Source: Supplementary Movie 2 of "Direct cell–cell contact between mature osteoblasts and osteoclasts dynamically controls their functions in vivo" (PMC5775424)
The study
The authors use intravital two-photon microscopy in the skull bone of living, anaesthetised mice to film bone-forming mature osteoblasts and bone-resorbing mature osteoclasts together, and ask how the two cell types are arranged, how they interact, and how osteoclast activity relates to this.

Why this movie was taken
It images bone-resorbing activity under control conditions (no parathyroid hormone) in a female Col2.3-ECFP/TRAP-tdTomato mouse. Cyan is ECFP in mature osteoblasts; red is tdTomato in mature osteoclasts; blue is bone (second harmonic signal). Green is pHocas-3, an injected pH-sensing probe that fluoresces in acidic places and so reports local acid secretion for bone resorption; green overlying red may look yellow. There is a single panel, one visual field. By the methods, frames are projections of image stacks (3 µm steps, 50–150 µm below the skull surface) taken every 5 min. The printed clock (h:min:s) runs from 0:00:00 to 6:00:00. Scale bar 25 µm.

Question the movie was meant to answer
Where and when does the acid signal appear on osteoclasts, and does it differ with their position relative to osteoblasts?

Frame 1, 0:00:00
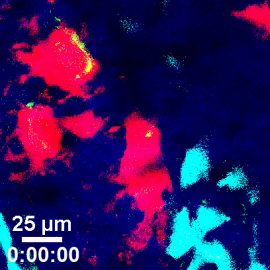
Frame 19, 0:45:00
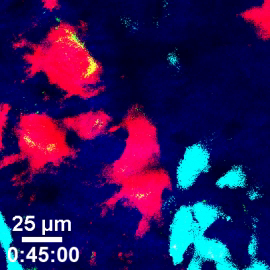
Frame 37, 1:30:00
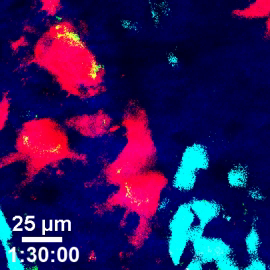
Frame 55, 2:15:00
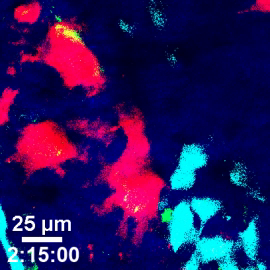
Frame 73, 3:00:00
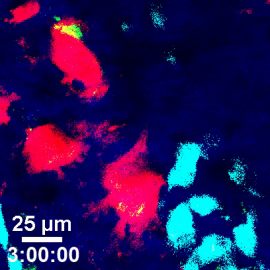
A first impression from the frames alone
A dim ECFP-positive patch lies against the near osteoclast during its weak phase and fades as its acid rises. Seen: besides the bright osteoblasts, a faint speckled ECFP patch sits almost against the osteoclast's flank from 0:00. It is clearest around 1:30-2:20, becomes sparse after about 3:00, and is almost gone by 4:05-4:30, when the acidic U becomes solid. The earlier notes measured distance only to bright osteoblasts and called the pre-1:15 period free of visible touching. Inference: a thin process, a deeper osteoblast or a low-ECFP osteoblast may have been beside the cell throughout. If so, the strongest objection to contact inhibition (low acid without touching) weakens. The arc was already growing from 1:15 while the patch was present, so the match is incomplete, and projection cannot show contact.

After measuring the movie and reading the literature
Faint osteoblast contact fades before osteoclast acid peaks
In one bone-resorbing cell, a faint piece of osteoblast signal lies against its side for about four hours and fades before the acid peaks; the paper's own 3D figure of this cell already marks contact there early and none later.

What cannot be tested comes first. This is one cell, seen in a saturated projection. Membrane contact needs the raw depth planes, cause needs an intervention, and the timing test did not support coupling: 16% of time shifts match as well as the real alignment.

The observation itself holds. A speckled cyan patch sits in the gap between the osteoclast and the lower bright osteoblast from the first frame. It stands well above empty bone, and its colour matches weakly labelled osteoblasts, not the acid probe. It is last solid at 4:05 and absent at 4:15. Across thresholds it drops below half strength for good by 2:35-2:50, about an hour before acid passes half its peak at 3:50-4:00. A green object crossing at 2:15 inflates its maximum. Total cyan falls by about a sixth while the patch falls by over four fifths, so general dimming is an unlikely sole cause; a local depth change remains possible.

The match with acid is incomplete. Acid begins to rise near 1:15 while the patch is strengthening, and at 4:00 acid is at 52-65% of peak with 19-39% of the patch left. The upper bright osteoblast also withdraws late, from 2.3 to 10 µm, and is an equal candidate.

The source paper settles the main point. Figure 2g shows this same cell: its 3D surfaces mark contact at the patch site at 0 and 160 min and none at 320 min, with acid index 2.19, 3.54 and 7.51. So the reader's inference that the low-acid period was not contact-free agrees with the published analysis; the earlier objection came from using bright cells in a projection. A reviewer raised the same gaps, and the 3D analysis was the answer; 'dim' cells were left out of scope. Supplementary Figure 2 shows the method and other cells.

Elsewhere, 0 of 5 movies give a clean repeat. Movie 7 has one loose parallel without touching. Movie 8 has one counter-case, a process against an osteoclast with a lasting acid rim. Movies 9 and 10 show dim osteoblasts on low-acid cells without a loss event.

Osteoclasts are known to repel osteoblasts on contact in PMC5482063, which could explain withdrawal, but acid was not measured there.

Verdict: a real patch whose main meaning, contact early and lost later, is already in the source paper. What remains is a 5-min time course in one cell, with cause untested.

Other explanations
1. Patch well above or below the osteoclast (about 10%). For: a projection hides depth, and z-steps are 3 µm. Against: published 3D colocalisation at 0 and 160 min.

2. Bleed-through or autofluorescence (under 5%). Against: colour and spectral unmixing.

3. Fading from focus, bleaching or display threshold alone (about 15%). For: patch tracks total ECFP (rho 0.78) and another dim cell fluctuates widely. Against: total ECFP falls from 10.3 to about 8.5 between 2:00 and 4:30 while the patch falls by over 80%; dim pixels elsewhere rise from 508 to 778. Total ECFP and bone signal drop at the end, so the last 45 min are unreliable.

4. Patch loss coincidental; acid rises through the osteoclast's own cycle or withdrawal of the upper bright osteoblast (about 45%, compatible with the main claim). The upper gap narrowed to 2.3 µm at 2:45, then widened to 10 µm by 4:30, so it fits the late rise about as well.

5. Detached fragment or vesicle cluster (about 10%). ECFP vesicles exist but are 0.26-1 µm; the patch spans several µm.

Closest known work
PMC5775424 (source, opened; nearest): same cell, contact at 0 and 160 min, none at 320 min, acid index rising. Left as new: only the 5-min course of the faint patch and its order relative to acid, in one cell.
PMC6443987 (opened in passages, review by the same group): repeats that osteoclasts in contact are non-resorptive; no dim patch.
PMC8873258 (opened in passages): ECFP vesicles of 0.26-1 µm in the same reporter mouse, with osteoclasts near vesicle-secreting osteoblasts; no acid timing.
PMC5482063 (opened in passages): osteoclasts repel osteoblasts on contact through Semaphorin 4D/Plexin-B1. It could explain a withdrawing osteoblast edge but does not measure acid.

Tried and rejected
Tight time-locking of patch and acid: step-change cross-correlation no stronger than -0.25 at any lag tested, shift null 16%. Patch riding on the osteoclast edge: levels correlate (0.79), but so do they with the osteoblast edge (0.84), and steps do not (0.15, p=0.40). Bleed-through or probe leakage: rejected by colour. General ECFP loss as sole cause before 4:30: unlikely. Movie 7 arm distance: segmentation lost the arm in the first half, so distance is not used. My first wording, that acid recovers while the contact is still there, was too strong: threshold tests show only a remnant of a fifth to two fifths by then.

